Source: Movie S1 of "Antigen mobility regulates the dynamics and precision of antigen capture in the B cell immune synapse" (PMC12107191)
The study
The authors present antigens to mouse B cells on glass-supported planar lipid bilayers made of one of two lipids, DOPC or DPPC, which have the same head group but different tails. They test whether antigen mobility in the presenting membrane affects B cell signalling and antigen extraction. The antigen is a DNA nanostructure carrying hapten molecules, tethered to biotinylated lipids through streptavidin.

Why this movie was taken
It is part of the characterisation of the bilayers, for single-particle tracking of the antigen-DNA complexes; this one is the DOPC bilayer, and a companion movie shows DPPC. There are no cells in this preparation. Single panel, greyscale, TIRF microscopy; bright spots are fluorescently labelled antigen-DNA complexes (the text given does not say which dye was tracked). Exposure 10 ms with no gap between frames, 100 frames, printed clock 0 to 990 ms. Scale bar 10 µm.

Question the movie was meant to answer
How, if at all, do individual antigen-DNA complexes move on a DOPC bilayer?

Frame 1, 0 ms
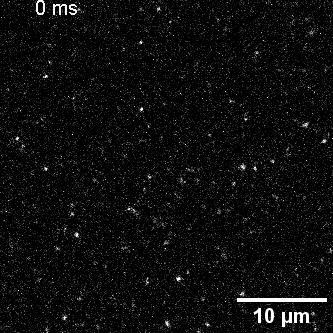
The system is a cell-free stand-in for an antigen-presenting membrane: a DOPC bilayer on glass, with hapten-bearing DNA nanostructures tethered through streptavidin to biotinylated lipids. A tethered complex can travel only as its lipid anchors allow. In other work, DOPC's kinked, unsaturated tails keep it fluid at room temperature, whereas DPPC's straight, saturated tails pack into a gel below about 41 °C, so anchors here would be expected to diffuse laterally. Streptavidin can bind more than one biotinylated lipid, which would add drag. For a B cell, this mobility should influence whether receptors can gather antigen into clusters and how much the membrane resists when they pull; the movie tests only the antigen's own motion.

At the start, a few dozen complexes lie scattered and mostly microns apart, with no large aggregates or obvious domains, sparse enough to follow many individually. Several are compact and bright, while others are dim, broad or slightly elongated. The differences could reflect dye number, neighbouring complexes, movement during the 10 ms exposure, or, for the most diffuse, loosely held or unbound complexes slightly above the membrane; noise also distorts the dimmest. One frame cannot separate mobile complexes from stuck ones, so mobility is still open.

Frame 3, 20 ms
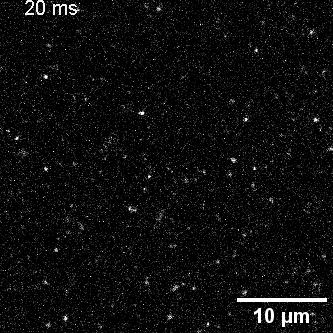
The DOPC bilayer is letting some antigen-DNA complexes move laterally, while others stay put, so the population is mixed. A bright complex in the right half of the field shifts about 1 µm in each 10 ms step and turns between steps. Two near the right edge also hop, by up to about 1 µm, and another in the upper centre creeps about 0.4 µm in total. Meanwhile at least ten complexes, spread over the left, centre and right, hold position to within about 0.1 µm, which rules out drift of the whole sample. The uncoordinated directions suggest thermal diffusion rather than flow.

The stationary complexes are probably held by bilayer defects, contact with the glass or direct adsorption, though 20 ms is too short to call them permanently immobile. In other work, labelled lipids in planar supported DOPC diffuse at about 5 µm²/s (PMC11957375), which predicts 10 ms steps of roughly 0.4-0.5 µm and only rarely 1 µm. The largest hops could therefore be mislinked neighbours or unusually fast, loosely held complexes. One complex near the top has vanished, by bleaching, blinking, detachment or a long jump.

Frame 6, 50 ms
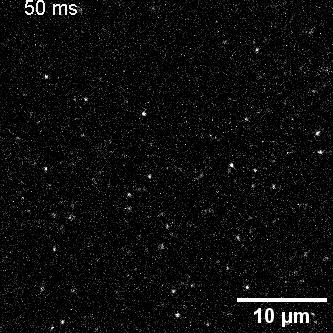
The DOPC bilayer lets its mobile antigen-DNA complexes wander independently, while a second group barely moves. Near the right edge, one complex steps about 1.1 µm, then 0.7 and 0.3 µm, partly turning back at the end. Its neighbour goes about 1.3 µm in a different direction, in steps of 0.4-0.6 µm, and a complex low in the field hops 0.9 µm and later backtracks. Such uneven, uncoordinated steps fit Brownian motion of the lipid anchor, very roughly several µm²/s from a few conspicuous tracks. The bright right-edge complex is followable frame to frame, so mislinking is a weaker explanation for at least some long hops.

The bright complex right of centre that moved 1 µm per step at the start now slows to steps of about 0.3, 0.6 and 0.2 µm, as if it is meeting a defect or the glass, although three short steps could also be chance.

Two complexes on the left have now stayed within about 0.1 µm for 50 ms, supporting local trapping. Another left-edge complex fades almost in place, and one nearby disappears and returns at the same spot, so blinking is likely for the latter; detachment or bleaching could explain the former.

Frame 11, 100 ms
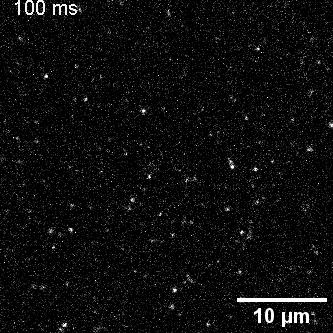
The DOPC bilayer continues to let neighbouring complexes diffuse independently. The two right-edge complexes now part: one wanders about 1.8 µm outward to the field margin, while the other zigzags about 1.2 µm back inward. Their 10 ms steps range from about 0.3 to 1 µm, and the inward one partly reverses, which favours Brownian motion over flow. These two tracks suggest around 10 µm²/s, fast for an anchor in supported DOPC; choosing conspicuous movers may bias this.

Other complexes on the left, in the centre and in the right half stay within a few tenths of a micron. Among them is the bright complex right of centre, which had been a fast mover at the start and now takes steps of only about 0.1-0.2 µm: a mobile complex has apparently become held. Mobile complexes pass within a few microns of held ones, so the traps are probably local rather than large gelled regions. The bright held complex appears as two spots about 0.6 µm apart at the end, perhaps because a mobile complex overlapped it or is just arriving. One held left-side complex fades in place and stays dark, consistent with bleaching or a long blink.

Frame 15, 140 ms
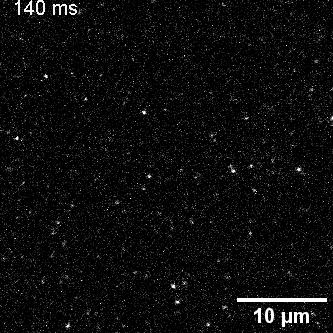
The DOPC bilayer shows at least three grades of mobility: free, slow and held. The conspicuous right-side complex goes about 2.5 µm in 40 ms, in uneven steps of roughly 0.4, 1.25, 0.8 and 0.6 µm. Its run mostly one way can arise by chance in a random walk, and the held complexes argue against sample drift. An unbound nanostructure should leave the thin TIRF layer within milliseconds, so this one's persistence favours a membrane tether, despite its high speed.

A bright complex right of centre creeps about 0.5 µm, so "held" was too strong; extra anchors or weak contact with the glass could slow it. Its companion stays about 0.6-1.2 µm away, making a brief passing overlap less likely. A nearby complex sits still for 30 ms, then apparently shifts 0.5 µm, suggesting that trapping may be reversible. Others on the left and near the centre remain fixed. A left-edge complex brightens in place, consistent with blinking.

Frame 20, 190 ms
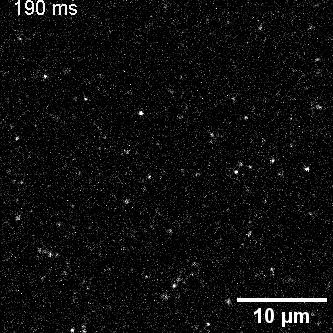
Free, slow and held antigen-DNA complexes continue to coexist in the DOPC bilayer, and the held ones show little sign of mass release. A bright complex on the right barely moves at first, then steps about 0.5, 0.7, 0.4 and 0.3 µm, turning back at the end. This one short track suggests roughly 5 µm²/s, but so few steps leave an uncertainty of about half the value, so it neither confirms nor overturns the earlier figure near 10 µm²/s.

In the lower centre, a mobile complex zigzags in steps of up to about 1 µm beside a held one and leaves dim and broad. It was not captured despite passing about 1 µm away, which supports very local traps. The complex at the lower-left margin creeps about 0.7 µm, perhaps because of several lipid anchors or weak contact with the glass.

The companion right of centre shifts around the bright complex, appears to merge with it, then separates to almost 1 µm. That argues against a rigid pair, but loose tethering or slow diffusion nearby remains possible. Another complex to its right brightens in place, consistent with blinking.

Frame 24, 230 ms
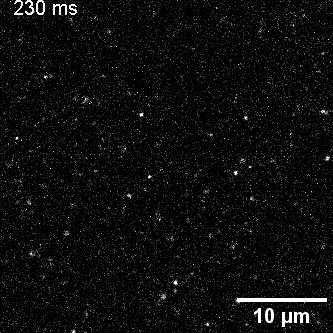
Mobile antigen-DNA complexes keep diffusing through the DOPC bilayer, and some seem to switch between pausing and moving. The bright right-side complex hardly moves, makes two steps of about 1.1 and 1.4 µm, then hardly moves again. Brief contact with a defect or the glass could cause this, but four steps cannot exclude chance. At lower left, another complex stays compact and fixed for 30 ms, then is replaced by a dim, broad signal about 0.8 µm away, which could be release or a different complex passing as the first went dark.

In the lower centre, the mobile complex takes 0.4–0.6 µm steps beside a nearly fixed one, yet ends close to its start. That fits a random walk, and its steps suggest roughly 7 µm²/s, as before from one short track. The companion right of centre moves out to about 1.6 µm from its bright neighbour, weakening the loose-tether idea. A held left-edge complex disappears for one frame and returns in place, consistent with blinking.

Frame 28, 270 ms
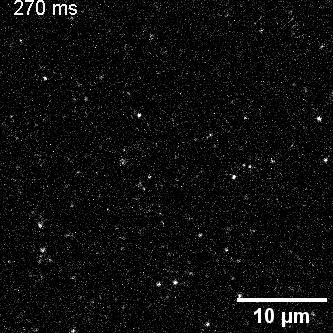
The DOPC bilayer still behaves as a fluid with local traps: tethered antigen-DNA complexes wander past others that stay put. In the lower centre, a mobile complex appears to jump about 1.6 µm, then takes steps of 0.5-1 µm with sharp turns, while its neighbour about 1 µm away stays fixed. That jump is long for a lipid anchor and could be a mislinked neighbour. At the right edge, another complex goes 0.7 µm inward twice, then turns and partly retraces its path, as expected of Brownian motion.

Left of centre, a mobile complex closes on a dim, held one until their signals overlap at 260 ms, then form an elongated, partly separated pair. This could be a passing encounter or weak contact, but shows no lasting capture. The bright complex right of centre creeps another 0.5 µm, so its slow motion persists, perhaps through extra lipid anchors. A held upper-left complex goes dark at 260 ms and returns nearly in place, consistent with blinking.

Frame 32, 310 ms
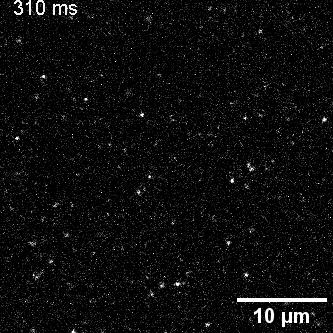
Mobile antigen-DNA complexes keep diffusing through the DOPC bilayer and pass close to held ones without being caught. Left of centre, the pair that overlapped at 260 ms has parted: the mobile complex takes steps of about 0.3, 0.3, 0.9 and 0.5 µm and remains free, while a dim and a brighter neighbour, each about 1 µm or less away at times, stay fixed. That makes the overlap a passing encounter. In the lower centre, two signals apparently merge into one broad signal at 300 ms, then lie about 1.5 µm apart, again with no lasting binding.

At lower right, a complex travels about 2.4 µm in uneven steps. At lower left, a held complex stays compact while mobile neighbours look smeared, probably blurred by motion within the exposure; one apparent 2.4 µm jump there may be a mislink.

Right of centre, another pair overlaps and separates but stays within about 0.7 µm, so weak contact remains possible. A held left-edge complex brightens in place, consistent with blinking.

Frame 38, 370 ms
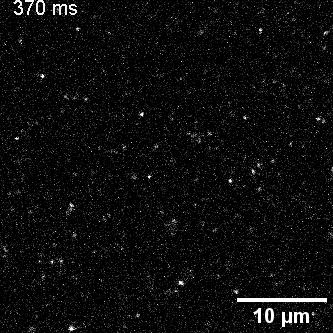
The DOPC bilayer keeps showing diffusion around fixed points, and a repeated approach still does not produce stable capture. At lower left, a mobile complex starts about 1.9 µm from a dim, held one, closes until their signals overlap at 340-350 ms, lies about 1.3 µm away at 360 ms, then appears to touch it again at 370 ms. The held complex stays within about 0.1 µm throughout. Revisiting is expected in two-dimensional diffusion, so attraction is not needed.

Left of centre, a mobile complex takes steps of 0.1-0.7 µm beside a compact neighbour that has stayed put for 60 ms. This suggests roughly 5-6 µm²/s, again from one short track. At lower right, another travels 2.2 µm net, slowing after its longest step (about 1.1 µm), perhaps by chance.

Right of centre, one member of the close pair stays nearly fixed while its partner moves off, apparently to about 1 µm or more, weakening my suggestion of lasting contact. Near the lower-left held complex, mobile neighbours cross too closely to assign identities.

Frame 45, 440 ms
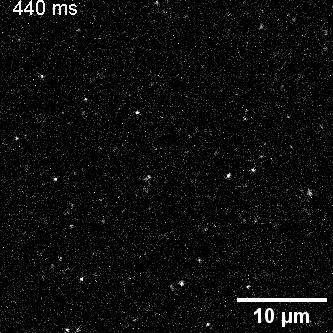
Some mobile antigen-DNA complexes in the DOPC bilayer now come to rest. On the left, a dim, streaked signal travels about 2.4 µm from 390 to 430 ms, and at 440 ms a compact, bright complex sits at the end of its path, as expected when a fast complex, blurred within each exposure, stops. At lower left, another travels about 2.6 µm in 50 ms, with uneven steps that shrink to 0.3 µm, and becomes compact. Both look like capture by a defect or the glass, though a single still frame is no proof.

Left of centre, a mobile complex starts about 1.7 µm from its fixed neighbour, closes to about 0.5 µm by 400 ms, is still close at 420 and 430 ms, and largely overlaps it at 440 ms. A shared defect or weak contact could slow it, but chance could explain a stay this short. The lower-centre companion ranges about 0.7-1.6 µm from its own neighbour, as free diffusion allows.

The bright complex right of centre creeps about 0.6 µm, and one in the upper centre about 0.5 µm after holding still, so the slow class persists. Several left-side complexes remain fixed, still arguing against drift.

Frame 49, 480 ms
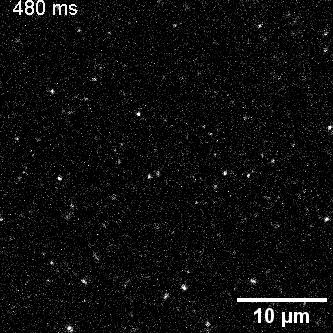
Two complexes that had just arrived now stay put in the DOPC bilayer while another breaks away, so trapping runs in both directions. The left-side complex that stopped at 440 ms keeps within about 0.5 µm and the lower-left one within about 0.4 µm, both compact and bright through 480 ms; for complexes that were stepping about 1 µm per frame, this favours real arrest over chance. In the upper left, a complex stays within about 0.3 µm for 20 ms, then steps about 0.9 and 1.0 µm and leaves its old site dark, as if released, although a mislink is possible.

Near the right edge, another goes about 3.5 µm in steps of 0.9, 1.1, 1.9 and 0.5 µm; the longest is extreme for a lipid anchor and may be a mislink or a loosely held complex.

Left of centre, the lingering complex overlaps its fixed neighbour again at 470 ms and lies about 1 µm away by 480 ms, which points to brief, weak contact at most. In the lower centre, the supposedly fixed complex creeps about 0.55 µm while its companion moves out to 2.2 µm, so I should have called it slow. Left-side complexes that stay put argue against drift.

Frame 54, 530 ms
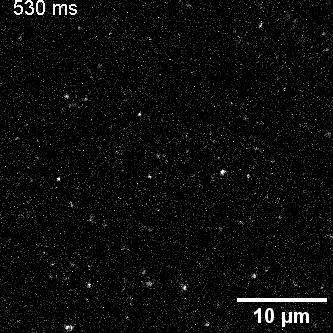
The DOPC bilayer keeps exchanging complexes between held and free. The left-side complex that arrived at 440 ms is still within about 0.3 µm, so its capture has now lasted 90 ms. At lower left, the other recent arrival stays compact while pausing, smears at 510 ms as it moves about 0.9 µm, moves again, then nearly stops and is compact once more, supporting motion blur as one cause of broad signals and showing that a hold can break and re-form.

The upper-left complex that broke away keeps wandering, in turning steps of about 0.7, 1.0, 0.6, 0.9 and 0.3 µm, so brief trapping and release now looks likelier than a mislink. Left of centre, the lingering complex moves from about 1.0 to 2.5 µm from its fixed neighbour in steps of 0.2–0.7 µm; that is ordinary diffusion, roughly 6 µm²/s from one short track, so that encounter ended without stable capture.

In the lower centre, a mobile complex travels about 2.3 µm while a new one appears nearby at 510 ms and stays put, perhaps by unblinking, arrest or landing. Two bright right-edge complexes disappear, probably by diffusing out of the field.

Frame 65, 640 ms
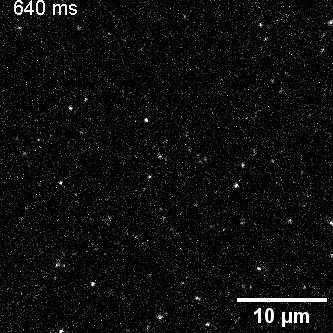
Two bright antigen-DNA complexes in the DOPC bilayer switch from held to mobile, strengthening the case for reversible trapping. In the lower centre, one complex stays within about 0.2 µm until 570 ms, then shifts about 1 µm in 10 ms and keeps wandering. Its neighbour was never really held: it swings about 1 µm out and back, is still only from 570 to 580 ms, then moves about 2.2 µm by 600 ms. An upper-centre complex holds until 580 ms, then creeps about 0.9 µm.

The bright complex right of centre barely moves until 580 ms, while a companion lies 0.6-0.8 µm away. A dim, broad signal then appears about 1.1 µm off, and by 640 ms a compact bright one lies about 2 µm from the start. This looks like release and motion blur, but the companion makes identity uncertain. If it is one complex, my extra-anchor explanation weakens: biotin-streptavidin bonds rarely open this fast, so passing contact with the glass or a defect fits better.

The left-side and lower-left arrivals remain captured, moving no more than about 0.6 µm. At least four other complexes stay fixed throughout, ruling out a sample shift.

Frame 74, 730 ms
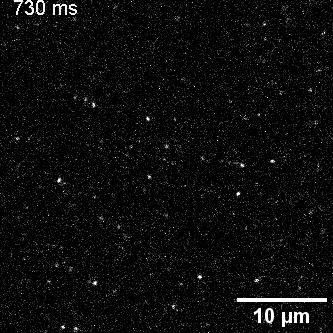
The mobile complex released earlier, if it is the same one, has nearly stopped again in the DOPC bilayer. The bright complex right of centre shifts another 0.7 µm by 660 ms, then stays within about 0.3 µm for 70 ms. Holding at two separate sites fits reversible contact with scattered defects or the glass better than a permanent extra anchor. Its former companion stays put throughout, and a dimmer held neighbour fades and brightens in place, consistent with blinking.

Elsewhere, diffusion continues. In the upper left, a mobile complex travels about 2.5 µm, passing a fixed one at about 1 µm without being caught, again pointing to traps of short reach. At lower right, another moves about 1.3 µm out by 660 ms, nearly returns to its start by 680 ms, then heads out again; these reversals argue against flow. A lower-centre complex smears at 710-720 ms and is compact and bright again at 730 ms, as if it has just slowed.

A complex at the bottom margin, fixed to within about 0.1 µm since the start, loses its signal between 690 and 700 ms in one step and stays dark, as expected when a dye bleaches rather than when a complex is released.

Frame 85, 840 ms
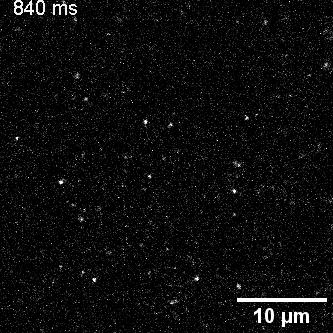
Tethered antigen-DNA complexes keep random-walking in the DOPC bilayer, while one recent mover stays captured. In the lower centre, the complex that smeared and turned compact at 730 ms remains within about 0.4 µm to 840 ms, bright and in steps of about 0.1 µm, so it has probably been caught at a defect or the glass.

At lower right, another travels about 3.9 µm inward by 800 ms, then turns back about 1.9 µm. A second lower-centre complex moves up to about 1.3 µm in one 10 ms step but ends only about 0.5 µm from its start. These reversals support diffusion. Both tracks suggest 10 µm²/s or more, fast for a lipid anchor though uncertain from so few steps.

In the upper left, a mobile complex lingers 1.2-1.6 µm from a fixed one for about 30 ms, then wanders 2.7 µm away uncaught.

The slow class also persists. The bright complex right of centre creeps about 0.5 µm, mostly after 780 ms. Its former companion shifts about 0.6 µm between 750 and 770 ms, then settles, as expected if contacts with the glass or defects break and re-form. The dimmer held neighbour fades in place, consistent with blinking or bleaching.

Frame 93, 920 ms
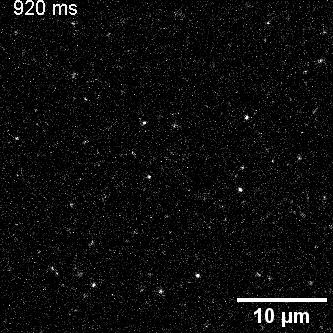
Antigen-DNA complexes in the DOPC bilayer still diffuse, creep or stay held, and a long-held one breaks away. The bright left-side complex that stopped at 440 ms is compact and in place until 860 ms; a broad, dim signal then moves by up to about 1.3 µm through 870-900 ms, and a compact one lies about 1.3 µm away at 910 ms before being lost. A signal traceable in each frame favours release after about 420 ms, with motion blur, over bleaching plus a chance passer-by.

At lower right, one complex travels about 2.6 µm net, zigzagging by about 0.3–1 µm; two dim signals about 1.3 µm apart at the end make its final position uncertain. An upper-left complex moves 0.7–1.7 µm at a time for most of the interval, yet ends only about 0.3 µm from its start, as a random walk allows.

The slow class persists. The bright complex right of centre barely moves until 890 ms, then creeps about 0.6 µm; its former companion makes its own 0.5 µm shift between 880 and 890 ms. A lower-left complex creeps about 0.5 µm more steadily, perhaps dragged by extra anchors or weak glass contact. At least four others stay fixed, so this is not drift.

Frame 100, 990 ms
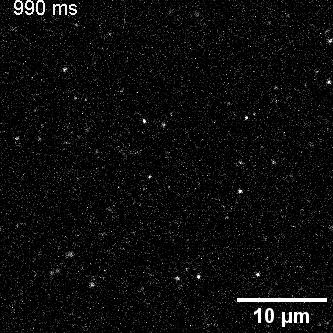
The DOPC bilayer ends the movie as it began, a fluid membrane in which free antigen-DNA complexes move among many that are slowed or held. Near the right edge, a mobile complex travels about 2.4 µm by 960 ms, then stays within about 0.3 µm through 990 ms. That looks like arrest at a defect or the glass, though 30 ms may be only a pause. Two earlier arrests have lasted: the lower-centre complex that stopped at 730 ms and the lower-left one that stopped by 530 ms are still within about 0.4 and 0.6 µm of their resting places.

At lower right, another wanders in steps of about 0.4–0.9 µm yet ends almost where it started, as a random walk allows. In the lower centre, one moves about 2.4 µm net, and a left-side complex passes within about 0.8 µm of a held one uncaught. Left-side and right-side complexes that stay within about 0.2 µm again exclude drift.

Overall, this movie supports lateral diffusion with reversible, local trapping. Across all free complexes, displacement grows steadily with time at about 10 µm²/s, so my hand-followed 5–10 µm²/s was not inflated. This movie alone cannot show that lipid type causes the mobility.

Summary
Antigen-DNA complexes tethered through streptavidin to lipids ride on a fluid DOPC sheet, so thermal motion of their anchors carries them sideways. Over 990 ms they show three overlapping behaviours. Free complexes take uneven 10 ms steps, commonly about 0.2-1 µm, with an average direction indistinguishable from zero and no memory from one step to the next, as Brownian motion predicts. Slow complexes creep: one in the upper centre ends roughly 1.3 µm from its start. Held complexes keep their place, including one near the centre and one right of centre at both 0 and 990 ms, which excludes sample drift.

Some complexes switch state in both directions. A left-side complex stops at 440 ms, stays about 420 ms and moves off after 860 ms; a lower-left one stops by 530 ms and a lower-centre one at 730 ms, both until the end. Releases follow 460 ms in the upper left and 570 ms in the lower centre. Free complexes often pass held ones within about 1 µm uncaught, so the traps seem local, probably bilayer defects or the glass. Some signals vanish and return in place, consistent with blinking; one at the bottom margin goes dark in a single step near 700 ms and stays dark, consistent with bleaching.

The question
Many complexes diffuse laterally and independently on DOPC, while others creep or stay put. Frames at 20-100, 310, 530 and 660-840 ms show turning, uncoordinated paths, and comparing 0, 140, 370, 640 and 990 ms shows fixed complexes among changing neighbours.

In number the answer is approximate. The displacement of free complexes grows linearly over 10-50 ms, giving about 10 µm²/s (roughly 7-15 depending on method and blur correction), faster than the roughly 5 µm²/s median reported for labelled lipids in planar DOPC bilayers (PMC11957375). About a third of the steps that can be linked are mobile and well over half are held or slow, but smeared fast complexes are easily missed, so the held share is probably overestimated. In the companion DPPC movie only about 1% of linked steps are mobile, which fits a gel; with one movie of each lipid this is a contrast, not proof of cause, and no B cell response can be judged here.

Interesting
1. A fluid membrane still holds some antigen. Several complexes remain fixed for most or all of the movie (confident). For a B cell, these could be points of stronger resistance to pulling. Longer tracking, photobleaching recovery, a polymer-cushioned bilayer and a control without biotinylated lipid would test glass or defect binding.

2. Complexes switch between held and free. Arrests at 440 and 730 ms, in which a dim, smeared signal turns compact and bright, and releases near 460, 570 and 860 ms suggest transient contacts lasting tens to hundreds of milliseconds (fairly sure; identity swaps remain possible). Sparser labelling and hidden-state analysis would give dwell times; recurring trap positions would indicate fixed defects.

3. Creeping complexes could carry extra lipid anchors, while the fastest could be loosely held. Streptavidin's several biotin sites make the first plausible, but brief sticking also explains creep, and mislinking could explain the very longest hops (low confidence). Monovalent streptavidin, varied biotin-lipid density and a co-imaged labelled lipid would separate these.

